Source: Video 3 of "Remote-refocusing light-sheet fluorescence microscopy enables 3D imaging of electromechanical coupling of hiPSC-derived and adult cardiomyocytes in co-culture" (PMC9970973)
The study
The authors place freshly isolated adult rat left-ventricle cardiomyocytes (adult-CM, usually quiescent) on top of a layer of human induced pluripotent stem cell-derived cardiomyocytes (hiPSC-CM, which can beat on their own), and use widefield and light-sheet microscopy to study how the two cell types interact.

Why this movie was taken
It gives a wide-field view of calcium at different co-culture ages. Three panels show day 0 (left), day 1 (middle) and day 2 (right). Cells are loaded with the calcium dye Fluo-4 (greyscale, brighter when calcium rises), which enters both cell types; adult-CM are told apart from the layer below by shape and baseline intensity. No electrical pacing is applied. Orange boxes mark regions measured in adult-CM, blue boxes regions in hiPSC-CM. This is 2D epifluorescence without optical sectioning, so out-of-focus light is included. The clock runs from 0.0 to 39.5 s, about 0.5 s per frame; playback is 4× real time. Scale bar 100 µm.

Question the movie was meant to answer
Does calcium change over time in each cell type at each co-culture age, and how does the timing compare between adult-CM and hiPSC-CM?

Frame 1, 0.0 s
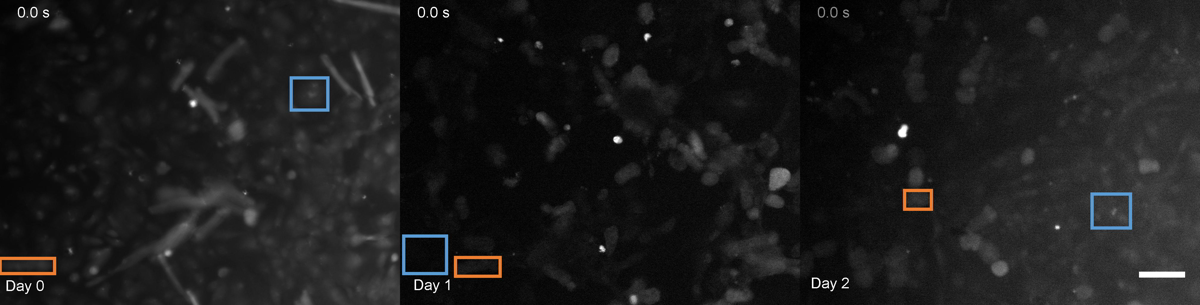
Two kinds of heart muscle cell share each dish: a layer of hiPSC-CM, which can pace itself, and adult rat ventricular cells laid on top. In both, depolarization opens L-type calcium channels, the entering calcium triggers release from the sarcoplasmic reticulum, and SERCA and the sodium-calcium exchanger then clear it. From other work, immature hiPSC-CM fire spontaneously partly because they have little of the inward-rectifier current IK1, whereas strong IK1 holds adult cells at rest. Without pacing, adult transients locked to those of the layer would suggest that excitation crosses between them, perhaps through new gap junctions. Half-second sampling can show shared beats, but not millisecond conduction delays.

At this instant most cells look close to resting calcium: Fluo-4 is dim in the layer and in the boxed adult cells on all three days, though one frame cannot separate rest from a gap between beats. On day 0 many adult cells keep the long rod shape of healthy ventricular myocytes; on days 1 and 2 many cells are shorter and rounder, probably reflecting remodelling or damage in culture. The few intensely bright, compact bodies are probably calcium-overloaded, dying cells or debris. Out-of-focus layer light also enters the adult boxes, so apparent synchrony will need care.

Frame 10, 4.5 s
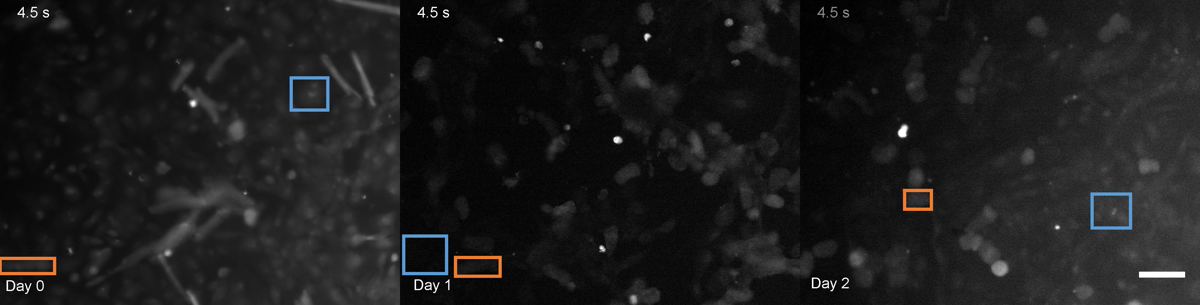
On days 1 and 2, individual cells in the adult layer raise calcium at different times, with no common beat. On day 2 an oval cell just above and beside the boxed adult shows the process best: calcium is high in one side at 3.0 s and highest at the opposite end by 3.5 s, as the first side fades. That shift, tens of µm per second, is far below electrical conduction and fits a calcium wave, in which calcium from one ryanodine-receptor cluster triggers the next. Probably an overloaded sarcoplasmic reticulum is releasing without an action potential.

Near the lower edge a rounded cell flares at 1.0 s and, more weakly, at 4.5 s; a touching cell lights from its own lower end at 1.5 s and fills by 2.0 s. At the upper edge one cell flares at 2.0 s and its neighbour at 3.5 s. Each signal keeps to one cell's outline, so these are cells firing in turn, not one wave crossing them.

The large bright day 1 cell had dimmed by 1.0 s, so it was mid-transient rather than overloaded or dying. Day 0 rods stay steady, as expected of quiescent adult cells. No boxed region shows a clear beat, so coupling remains undemonstrated.

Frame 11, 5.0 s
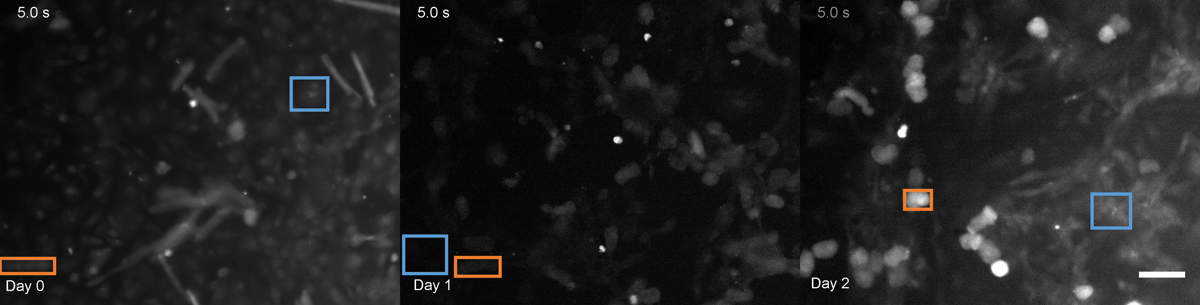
On day 2 the culture fires as a unit: between 4.5 and 5.0 s, hiPSC-CM strands, including those in the blue box, and many adult cells, including the boxed one, raise calcium together. The rise spans more than 800 µm within one frame, so it travelled at over 1.5 mm/s. That is too fast for a calcium wave relayed between ryanodine-receptor clusters, and points to an action potential opening L-type channels in cell after cell. The boxed adult cell far outshines the layer around it and has sharp edges, so this is its own transient rather than out-of-focus light.

The layer probably paces the adult cells through new gap junctions, although the frame cannot show which fired first, and mechanical triggering remains possible. The cell just above the boxed one barely responds, so recruitment looks incomplete. Days 0 and 1 show no comparable beat. The lack of a common day 2 beat noted earlier was therefore an interval between beats, with local releases occurring in it.

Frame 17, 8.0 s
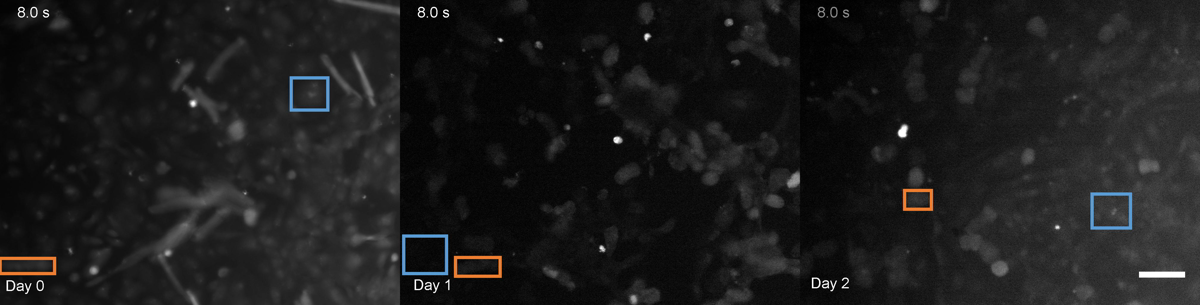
On day 2 the cells clear the calcium from the shared beat, and no second common beat follows within 3 s, so the pacing is slow. Many adult cells lose most of their signal by 5.5 s. The boxed one takes until about 6.5-7.0 s, and many hiPSC-CM strands also fade gradually. SERCA and sodium-calcium exchange probably do this work; slower clearance in the layer would fit the sparse sarcoplasmic reticulum known in immature hiPSC-CM, though out-of-focus light blurs the comparison.

Between beats, adult cells still release calcium on their own. One in the right-hand upper chain, which had not joined the beat, flares alone at 6.5 s and fades by 7.5 s, without recruiting its neighbours. At 8.0 s the oval cell, which had joined the beat, brightens mainly at one end, as expected when a calcium wave starts from a local release site. The cell above the boxed one stays flat throughout, consistent with its not being recruited.

Day 1 cells keep flickering singly, including one at the edge at 8.0 s. Day 0 rods remain quiet, but a small round cell beside them brightens from 6.5 s and is still bright at 8.0 s, so calcium there is not entirely still.

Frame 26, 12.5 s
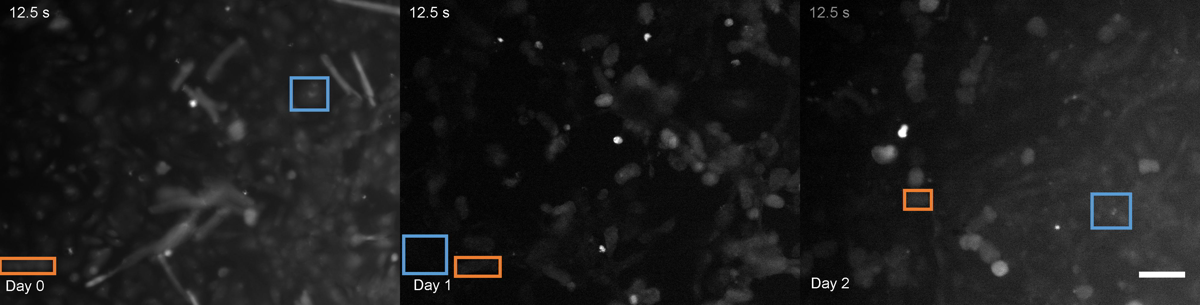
On day 2 the adult cells keep releasing calcium individually, while the hiPSC-CM layer, including the blue box, shows no second common beat, now 7.5 s after the first. The oval cell left of the boxed adult cell shows this best: calcium rises at one end at 8.0 s and is highest at the opposite end by 9.0 s. It starts again at the first end at 12.0 s and fills more of the cell by 12.5 s. Crossing about 50 µm in 0.5-1 s fits a ryanodine-receptor calcium wave. Its return after 4 s probably reflects the time needed to refill the store and let release channels recover.

Three widely separated cells flare by 9.5 s, but the layer stays dim, so this is probably coincidence. One flares beside touching neighbours that stay dark; another does so at 11.5-12.0 s. Local release therefore need not excite adjoining cells, even where gap junctions may exist.

Day 1 cells flicker at different times. On day 0 most rods remain quiet, but a slender cell in line with the long central rods brightens over 12.0-12.5 s while the layer stays dim, so private calcium release is not confined to the older dishes.

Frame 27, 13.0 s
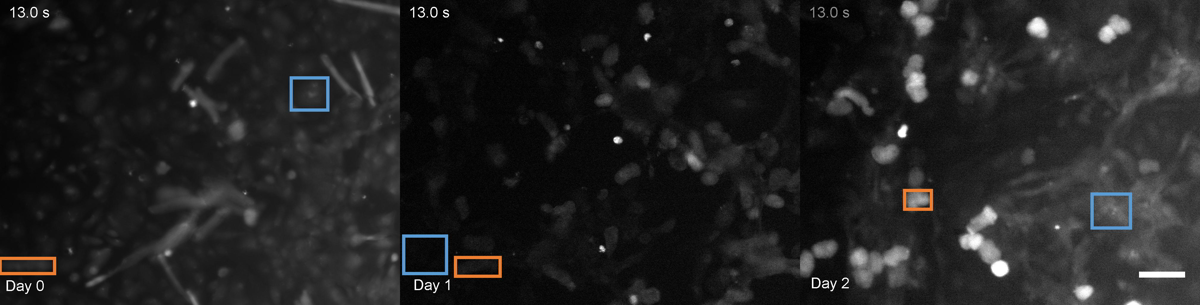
On day 2 the co-culture fires its second shared beat, 8 s after the first. Between 12.5 and 13.0 s, hiPSC-CM strands, including those in the blue box, and many adult cells, including the boxed one, raise calcium within one frame. Repeated recruitment of both cell types makes chance overlap of separate local releases unlikely and strengthens the case for a shared action potential, probably paced by the layer. Which type leads remains unresolved at 0.5 s sampling. About 7 beats per minute is slow. In this study an hiPSC-CM culture without adult cells also beats only about every 6 s, so the slow pace may belong mostly to the layer; coupled adult cells with strong IK1 could add to it, but that is a guess.

The cell above the boxed one stays flat again, so its failure is persistent; it may be uncoupled or unable to release calcium. The oval cell already carrying a wave becomes more evenly filled but gains little brightness, perhaps because its store was partly spent.

Day 1 shows only a few cells brightening, with its boxes dark. The day 0 layer stays dim, though the slender cell near the long rods is still bright.

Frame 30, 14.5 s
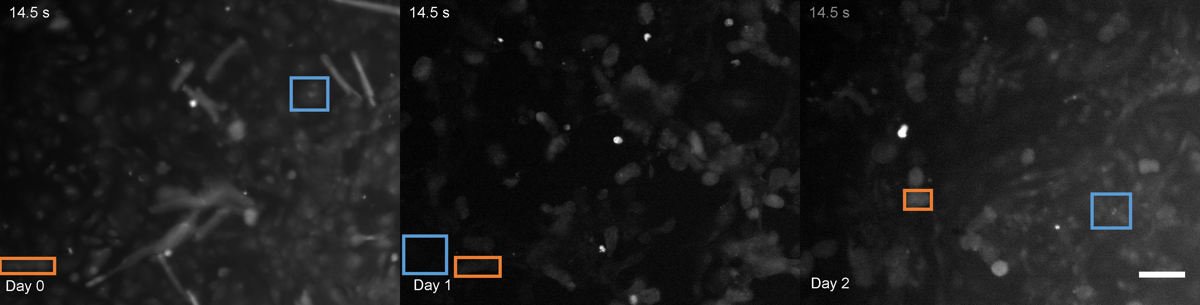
On day 2 the cells clear the calcium from the second shared beat, much as they did after the first, so the slow, cell-specific recovery is repeatable. Many adult cells lose most of their signal by 13.5 s, including the oval cell already carrying a wave. The boxed cell lags: it looks patchy at 13.0 s, is fuller and slightly brighter at 13.5 s while its neighbours fall, and nears baseline by 14.5 s. Its release is probably poorly synchronized inside the cell, perhaps because cultured myocytes lose T-tubules and calcium must spread inward between ryanodine-receptor clusters; later activation is also possible. A later peak therefore need not mean slower SERCA.

A round cell at the end of the lower chain also declines slowly, so its intense signal was a transient. The hiPSC-CM strands fade gradually again.

On day 1 a cell near the edge flares at 13.5-14.0 s and another lights at one end at 14.5 s, again without a common beat. On day 0 the slender cell near the long rods fades over the same second, after staying raised for about 2 s, while the layer and most rods stay quiet.

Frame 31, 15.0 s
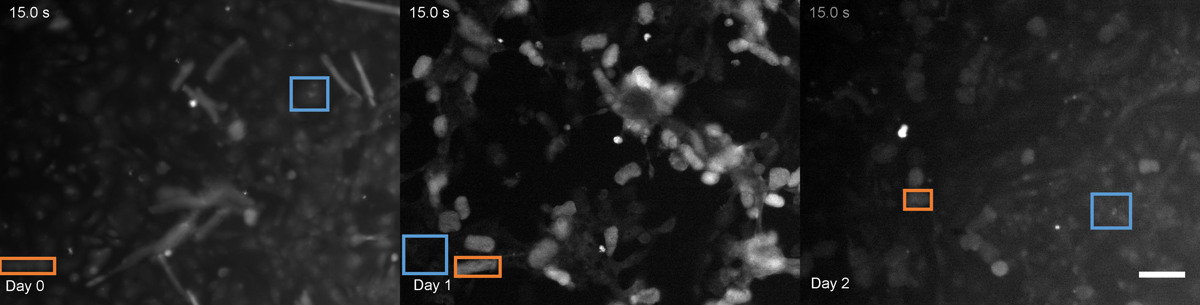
On day 1 the co-culture fires its first shared beat in this movie. Between 14.5 and 15.0 s, adult cells across more than 800 µm raise calcium within one frame, including the boxed rod, which was dark before. As on day 2, this is too fast for a relayed calcium wave and points to an action potential opening L-type channels in cell after cell. The earlier reading that day 1 had only single-cell flickers was therefore a long interval between beats.

Thin processes and dim sheets between the clusters also brighten. These are probably hiPSC-CM carrying excitation across the gaps. The blue box looks dark but rises by about 70% over its very low resting signal in the same frame, so the layer clearly takes part; whether it leads is unproven. An elongated cell already bright at 14.5 s gains little while its neighbours surge, probably because its release channels or store had not recovered; some cells to its right also respond weakly.

Day 2 stays between beats, so each dish keeps its own rhythm; the day 0 layer remains quiet.

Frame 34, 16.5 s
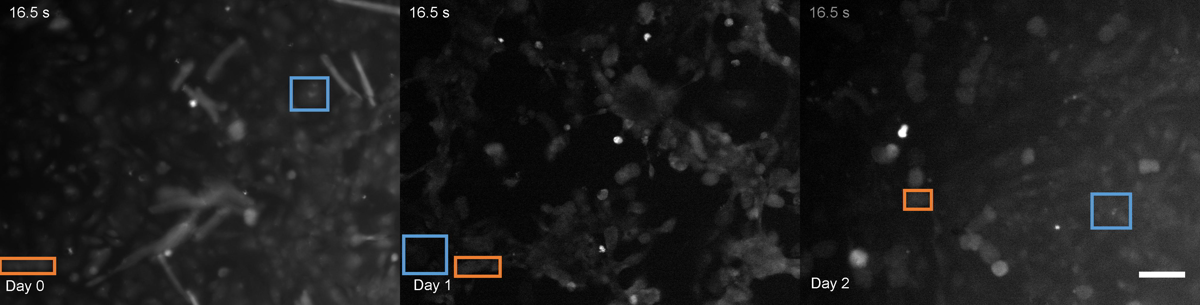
On day 1 the two cell types peak and recover at different rates after their shared beat. Most bright adult-like cells are highest at 15.0 s and lose nearly half of their rise by 15.5 s; the boxed rod falls only slightly at first but nears baseline by 16.5 s. The blue-box hiPSC-CM are still gaining calcium at 15.5 s, reaching about twice their resting signal, and many dim sheets between the clusters hold or rise with them before fading through 16.5 s. This repeats the day 2 contrast and fits fast, store-driven release and stronger SERCA uptake in adult cells, with slower inward spread and removal in hiPSC-CM, which lack T-tubules (PMC5808345). A later layer peak does not tell us which type fired first. An elongated cell and a patchy round one within the central cluster barely change, so they probably did not take part in the beat.

Local release resumes quickly: one day 1 cell flares alone at 16.5 s. On day 2, the oval cell near the boxed adult lights at 15.5 s, and its signal shifts to the opposite side by 16.5 s, as a calcium wave would; another flares near the edge while the layer stays dim. Day 0 remains quiet.

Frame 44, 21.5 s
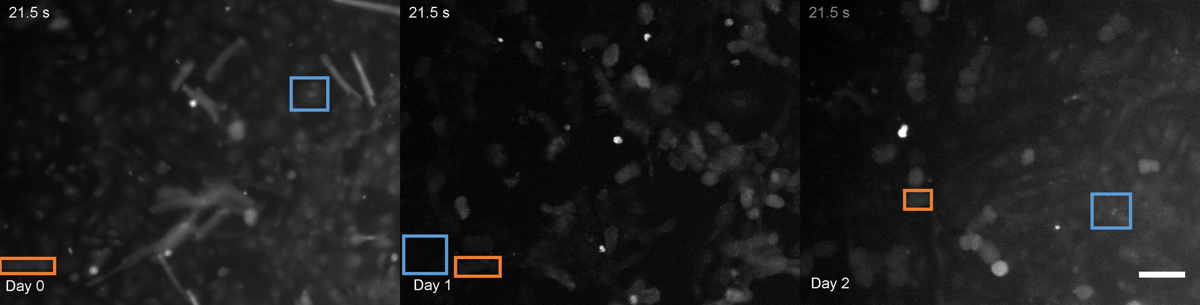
On day 2 the adult cells return to releasing calcium one at a time, and the third shared beat is late: at 21.5 s, 8.5 s after the second, both cell types are still dim. The first interval was 8 s, so the pacing is not strictly regular. The oval cell beside the boxed adult has started waves at 8.0, 12.0, 15.5 and now 18.0 s, every 2.5-4 s. The first wave after each beat came 2.5-3 s later, so a beat may empty the store and restart its refilling, but two beats cannot show this.

Two cells in the upper chains flare, at 18.0 and 20.0 s, and each signal stops at the shared border. At the upper edge, though, one cell flares at 19.5 s and its touching neighbour lights from 20.0 s, as they did at 2.0 and 3.5 s. The neighbour starts on its far side, so calcium did not simply cross between them; at 10.5 s the first cell flared without it. Sodium-calcium exchange current from one cell is probably too small to excite a partner reliably.

On day 1 the sheets between the clusters darken, so their brightness was mostly the decaying beat. Cells there again flicker separately. On day 0 only isolated small cells change, including a round one that brightens over 20.0-21.5 s.

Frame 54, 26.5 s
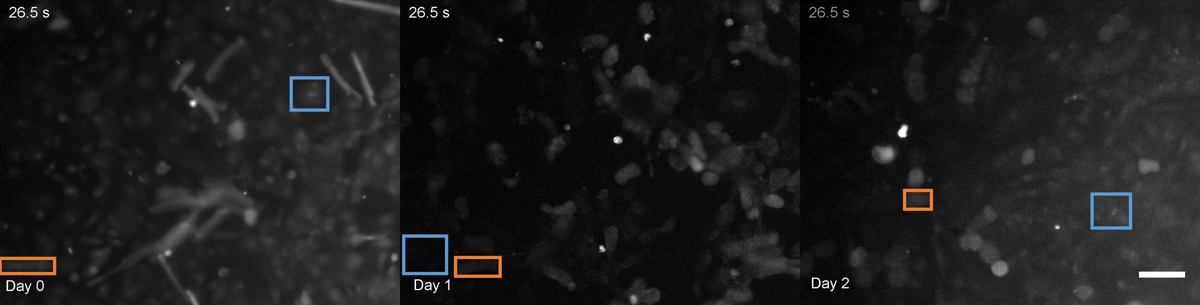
On day 2 the co-culture fires its third shared beat, visible by 22.5 s, about 9.5 s after the second. Both cell types are recruited again, so the link holds, with a slightly irregular pace. This frame catches the beat earlier than the others: many adult cells are already near peak, while the hiPSC-CM in the blue box are only about halfway and reach their peak at 23.0 s. Adult cells that are excited promptly therefore rise faster than the layer. Response is least complete toward the lower right in both cell types, probably because excitation reached there later.

The boxed adult cell has made only a third of its rise at 22.5 s, unlike its immediate neighbours, and peaks at 23.0 s; the upper rod of the lower chain lags too. These cells either release calcium slowly inside or reach threshold late, by less than half a second. The cell above the boxed one stays flat a third time.

The oval cell had just begun another private wave at 22.0 s, yet fills very strongly at 22.5 s, so a recent release does not prevent a large response. It is bright again at 26.5 s, more at one end, as in a new wave.

On day 1 several clustered cells brighten at 23.0 s, and one beside the boxed rod at 25.5 s, but both boxes stay dark, so neither is a common beat. The day 0 layer remains quiet.

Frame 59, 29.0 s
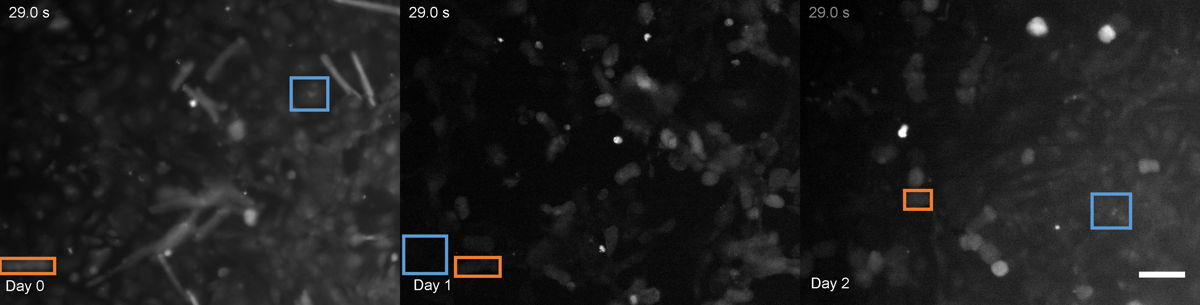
On day 2 the adult cells are between shared beats, 6.5 s after the third, and store release proceeds cell by cell. The oval cell's signal shifts to its far side by 27.0 s and fades by 27.5 s, confirming the new wave. In the left-hand upper chain, one cell brightens first at its outer end at 27.5 s, fills by 28.0 s and stays brightest near its partner at 28.5 s. The partner remains dim, as does the cell touching another that flares at 27.0-27.5 s. Release again stops at cell borders.

Two cells about 150 µm apart near the upper edge begin rising by 28.5 s and are intense by 29.0 s. The layer between them and the boxed regions stay dim, so this is probably overlapping private releases; local electrical triggering cannot be excluded.

On day 1 adjoining cells in the cluster flare at 27.0 s, with others lighting later, but no common beat follows. On day 0 the quiet ends at 29.0 s: calcium edges up across the whole layer, and the boxed adult rod gains nearly half of its resting signal, so a beat shared by both cell types is probably starting.

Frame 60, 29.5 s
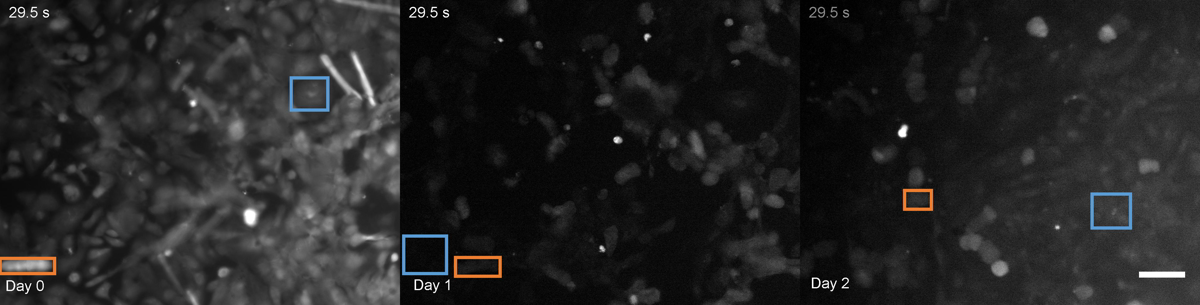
On day 0 the co-culture fires its first beat of the movie. The faint rise at 29.0 s becomes strong by 29.5 s, and hiPSC-CM across more than 800 µm rise together, all by a similar fraction of their response. As on the older days, that is too fast for a relayed calcium wave and points to an action potential spreading through the layer. The earlier quiet of the day 0 layer was therefore a pause of at least 29 s between beats.

Adult cells take part too. The boxed rod, barely visible before, now outshines the layer and is already near its full rise, and two rods near the blue box brighten along their length, so these are their own transients. Several rods in the centre gain little and are probably uncoupled or damaged. Shared firing this soon after plating suggests early electrical contact, but one beat cannot exclude mechanical triggering or show who led. A compact round cell also surges, so it still handles calcium.

On day 2 the two intense cells decline without recruiting the layer; day 1 shows no common beat.

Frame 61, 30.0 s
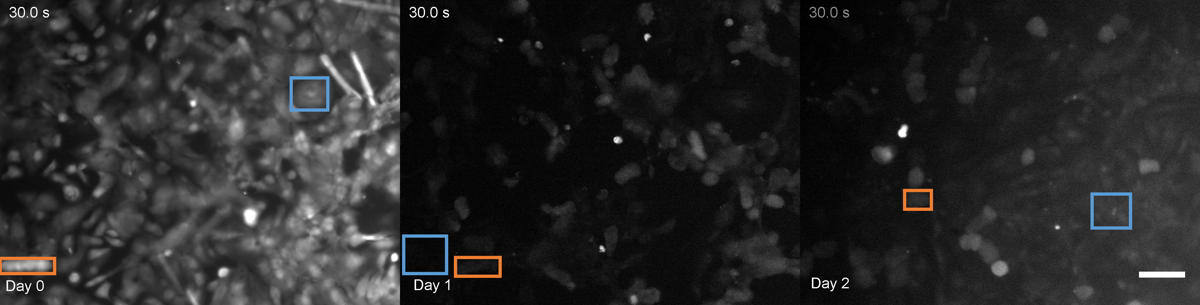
On day 0 the hiPSC-CM layer is still raising calcium a full second after the beat began, while the adult cells have almost stopped gaining. Layer cells had made only about two thirds of their rise at 29.5 s and the blue box less than half; both are clearly brighter at 30.0 s, and cell-free gaps stay dark, so the rise is cellular. The boxed adult rod and one rod near the blue box had made over 90% of their rise at 29.5 s and gain only a little more; the other nearby rod still climbs slightly. The shared beat therefore levels off earlier in the adult cells, probably because their dense T-tubules and sarcoplasmic reticulum release calcium quickly throughout the cell, whereas immature layer cells, with few T-tubules, depend on slower inward spread. An earlier adult plateau does not mean the adult cells fired first.

On day 2 the oval cell beside the boxed adult carries another wave alone, 3.5 s after its 26.5 s release, matching its own cycle of store refilling. The two intense upper cells fade further. Day 1 shows no common beat.

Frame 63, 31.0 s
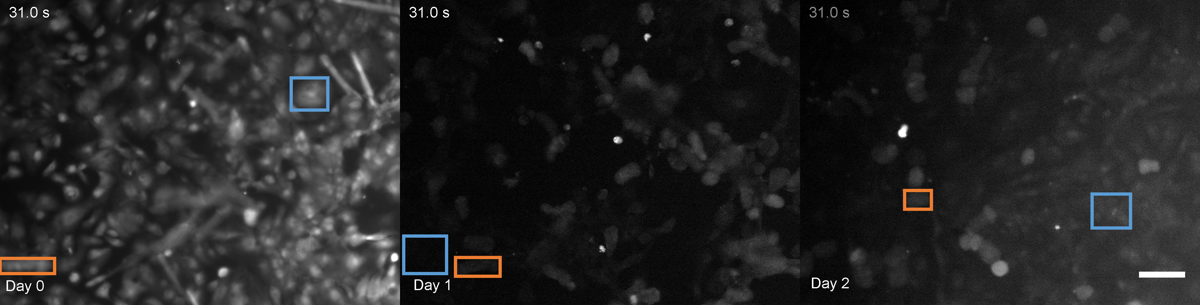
On day 0 the cells now clear the calcium from their shared beat, the adult cells ahead of much of the layer. The boxed adult rod drops steeply and has lost over half of its added signal by 31.0 s, and the two rods near the blue box dim along their length. The hiPSC-CM layer as a whole keeps about two thirds of its rise, and the blue-box region peaks only at 30.5 s and still holds about 85% at 31.0 s, so layer cells differ in timing and decay. This repeats the adult-layer contrast of days 1 and 2, so it is already present at plating and probably reflects each cell type's own calcium handling rather than something acquired in co-culture. The compact round cell also falls, confirming a transient.

On day 2 the oval cell's signal shrinks toward one side at 30.5 s and is nearly gone by 31.0 s, completing another private release without recruiting the layer. On day 1 an elongated cluster cell fades while a separate upper cell rises, again with no common beat.

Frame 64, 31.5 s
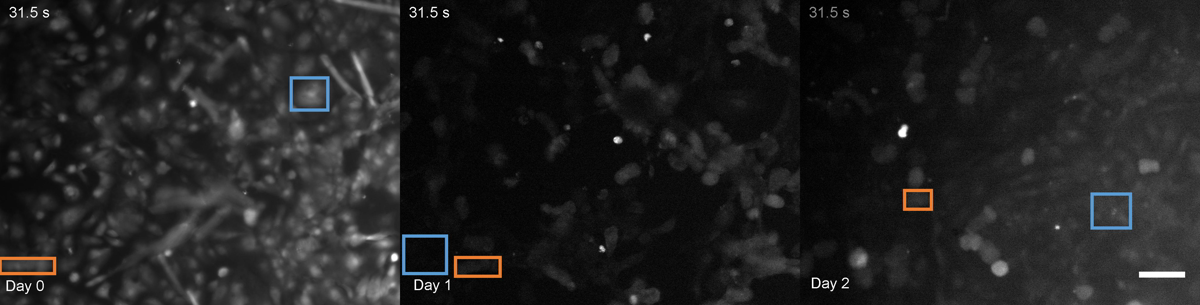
On day 0 the hiPSC-CM layer continues to clear calcium from its beat, now about 2.5 s after it began. Layer cells dim together across the dense region to the right of the central rods, each keeping its shape and place, so Fluo-4 is reporting falling calcium and not cell movement. SERCA and sodium-calcium exchange probably do this, slowly in immature cells with a sparse sarcoplasmic reticulum. The blue-box region still holds nearly two thirds of its rise, one of the slower areas. The boxed adult rod keeps only about a fifth, and the two rods near the blue box dim further, so adult cells still lead the recovery.

On day 2 a rounded cell near the lower edge, dark at 31.0 s, flares alone while the boxed regions stay dim. This is another private store release; a fourth shared beat has not come 9 s after the third. Day 1 shows no common beat.

